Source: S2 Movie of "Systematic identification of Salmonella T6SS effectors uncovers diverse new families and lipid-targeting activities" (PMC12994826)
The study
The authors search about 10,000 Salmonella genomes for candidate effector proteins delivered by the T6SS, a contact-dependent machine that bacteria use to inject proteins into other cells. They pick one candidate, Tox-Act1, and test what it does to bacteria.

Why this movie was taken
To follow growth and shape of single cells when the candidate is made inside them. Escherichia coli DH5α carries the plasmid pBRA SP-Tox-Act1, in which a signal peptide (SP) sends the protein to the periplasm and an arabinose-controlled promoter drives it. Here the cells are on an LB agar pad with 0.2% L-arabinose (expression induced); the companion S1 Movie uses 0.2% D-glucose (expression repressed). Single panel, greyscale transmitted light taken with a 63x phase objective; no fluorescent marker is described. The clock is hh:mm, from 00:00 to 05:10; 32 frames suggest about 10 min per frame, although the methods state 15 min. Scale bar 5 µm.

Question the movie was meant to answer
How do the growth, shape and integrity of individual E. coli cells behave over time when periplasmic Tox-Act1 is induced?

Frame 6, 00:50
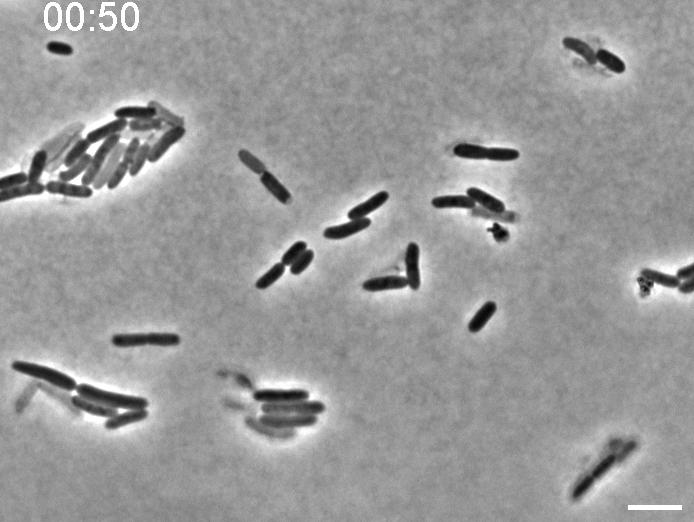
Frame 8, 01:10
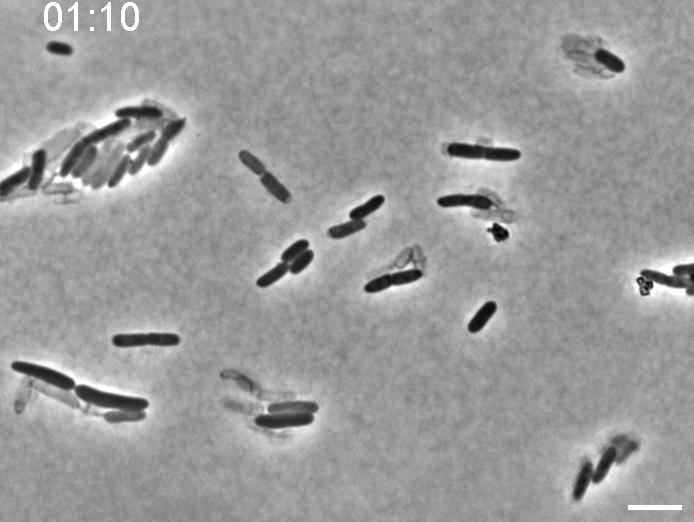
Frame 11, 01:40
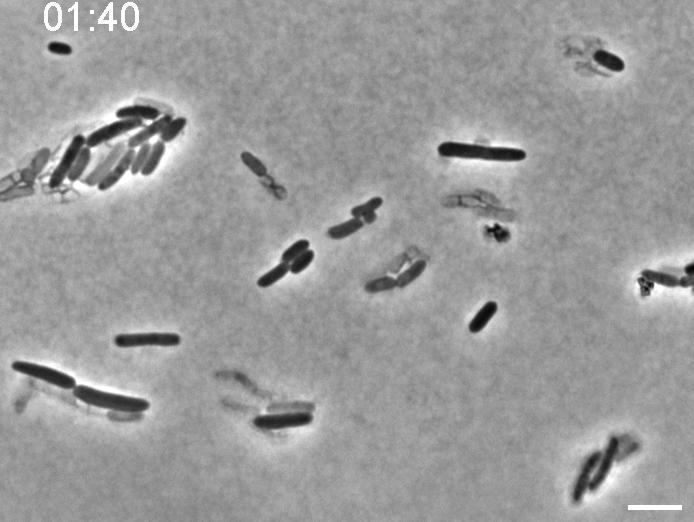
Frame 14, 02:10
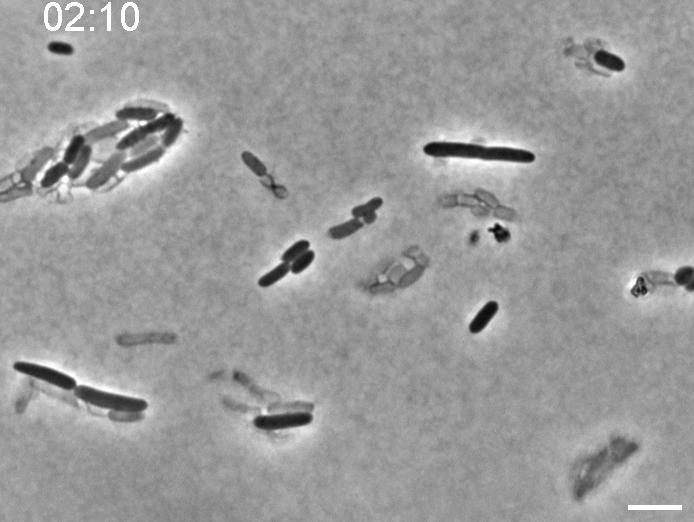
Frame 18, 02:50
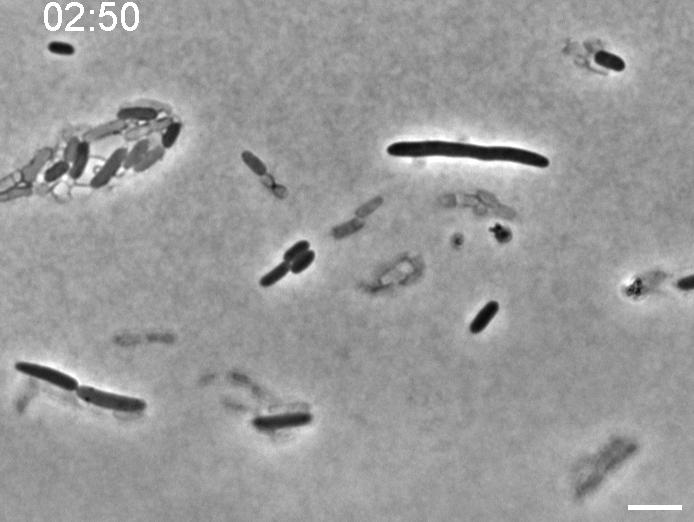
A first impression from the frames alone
Dense side protrusion persists for about 50 minutes, then disappears as the cell empties. Seen: the upper cell is an ordinary rod at 01:10. By 01:20 it is shorter and greyer and carries a stubby lateral lobe as dense as the cell body. The lobe persists to 02:10. By 02:20 the lobe is gone and the cell is a pale, straight, rod-shaped ghost. Established: turgor can push inner membrane and cytoplasm through a local gap in peptidoglycan. Inference: this looks like a sacculus breach with the membrane still sealed for many minutes, followed by a second, membrane-level failure. It is one of the few events here that points to wall damage as a distinct early step. The lobe forming on an already paling, shrinking cell is odd, because lost turgor should not drive extrusion. The breach may have come first, within the same unsampled interval.

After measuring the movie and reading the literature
One poisoned bacterium bulges sideways before emptying
In one E. coli cell making a membrane-degrading toxin, the cell shrank and greyed, carried a side bulge as dense as its body for about 50 minutes, then emptied to leave a straight rod-shaped shell; one more cell in the movie may have done something similar, while most dying cells did not.

What could not be tested comes first. The movie has no membrane, wall or cytoplasm marker, no inactive-toxin partner and only 10-min sampling (15 min by the Methods), so a wall breach is inferred, and the strong case is one cell.

That cell is the upper of two sisters just above centre. At 01:00 both are dark rods. By 01:10 the lower has greyed and shortened; the upper is still dark but slightly shorter. By 01:20 the upper is shorter and greyer and carries a stubby side lobe near mid-cell. The lobe is real: its site goes from -27 to 104 grey levels darker than background, against noise of about 5, and stays at 95-109, like the body, to 02:10. Its area rises from about 0.90 to 1.11 um2. By 02:20 lobe and body have emptied together and one straight rod ghost remains.

A folded cell should leave a bent or split ghost, and an overlying fragment should not empty in step with the cell. The simplest reading is enclosed cytoplasm pushed out through a local gap in a sacculus that otherwise kept its shape, with the membrane failing later. A cell that has lost small solutes but kept its macromolecules could still inflate a weak spot slowly; only about 11% of integrated contrast is lost when the lobe appears, against 53% at emptying, though phase contrast is not a linear measure of mass and the thresholds differ between frames. Lobe contrast also drifts down, 109 to 96, so slow leak or dilution was under way.

'Breach first' is not supported. The sister greyed with no lobe. A top-right cell was greyer at 00:50 while still a plain rod, then at 01:00 showed two grey bodies side by side, one a broad bag, gone by 01:40. That cell is only a probable repeat: its contrast halved as the bag appeared, and which body is extruded is uncertain. A bottom-right lobe is ambiguous. At least about 20 other cells die without such a lobe, by a rough tally. In the glucose control, 3 of 3 paling cells that could be followed stayed rod-shaped, too few to show toxin dependence.

The paper says that cells lysed without losing their rod shape, suggesting unaffected peptidoglycan; Fig 3C shows another cluster. One lobed cell adds an exception but does not overturn this, and a wall gap in a dying cell can be secondary. Bulging is known for VgrG2b, a periplasmic T6SS effector, and for cephalexin, where bulges last about 3 min without osmotic support. What is left as new is one persistent lobe with a different toxin class: a new case of a known kind.

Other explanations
1) Folded or snapped cell half: about 7%. The body stays 3.2 um long with the lobe as extra, and the ghost is one straight rod. 2) Overlying fragment or piece of the neighbour: about 10%. No free dark object is at the site in frame 8, and the lower sister keeps its area (3.68 to 3.59 um2), but its pole is close and 10-min sampling could miss a transfer. 3) Outer-membrane or periplasmic bleb without wall gap: about 10%; its density matches cytoplasm, which such a bleb should not. 4) Softened wall or misplaced growth: under 5%; it arose within 10 min in a shrinking cell and left no branched ghost. 5) Focus or display artefact: under 2%; no drift, other cells unaffected, though the lobe edge is slightly blurred in frame 9. 6) Generic dying-cell event rather than toxin effect: open; 0 of 3 in S1 against 1-3 of about 20 or more in S2 does not distinguish them.

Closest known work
Nearest, opened by passages: PMC6899460, periplasmic T6SS effector VgrG2b in E. coli gives membrane blebs mainly at mid-cell, then rounding and lysis. Same: periplasmic T6SS toxin, bleb near mid-cell. Different: metallopeptidase with a division/wall-like defect, rod shape lost. PMC8372035 (opened by passages): cephalexin bulges through wall defects, mean lifetime about 3 min, tens of minutes under hyperosmotic medium. Same: bulge, then rupture. Different: antibiotic; here one lobe lasts about 50 min with no added osmolyte. PMC11612287 (opened by passages): complement outer-membrane damage precedes inner-membrane permeation by tens of minutes; no micron lobe in passages read. PMC9550808 (opened by passages): periplasmic Tle1 phospholipase in DH5alpha raises permeability without lysis; no bleb in passages read. Search openings only: PMC4834629, PMC8289217, PMC12081710. Left as new: one long-lived, body-dense side lobe in one cell making a phospholipase effector; not met in 8 open-access title/abstract searches.

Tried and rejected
First crops missed the upper cell. Fold, fragment, drift, repeated frames and focus tested and not favoured. Residual smear at the lobe site after emptying: 1-8 grey levels, within noise, not claimed. First noise estimate included cells (sd 34), replaced from an empty area (sd about 5). First body probes for the top-right cell missed it; the re-measured values show its contrast halving as the bag appears, and its late bag values (15-28) are only about 3-5 noise sd, so I downgraded it from clear to probable. Bottom-right lobe (lobe 71, tip 103 in frame 5): origin hidden by overlapping cells, and a growing neighbour enters the probe at frames 10-11; ambiguous. Pale round object beside the top filament: too pale to count. Not done: a segmented count of all dying cells.

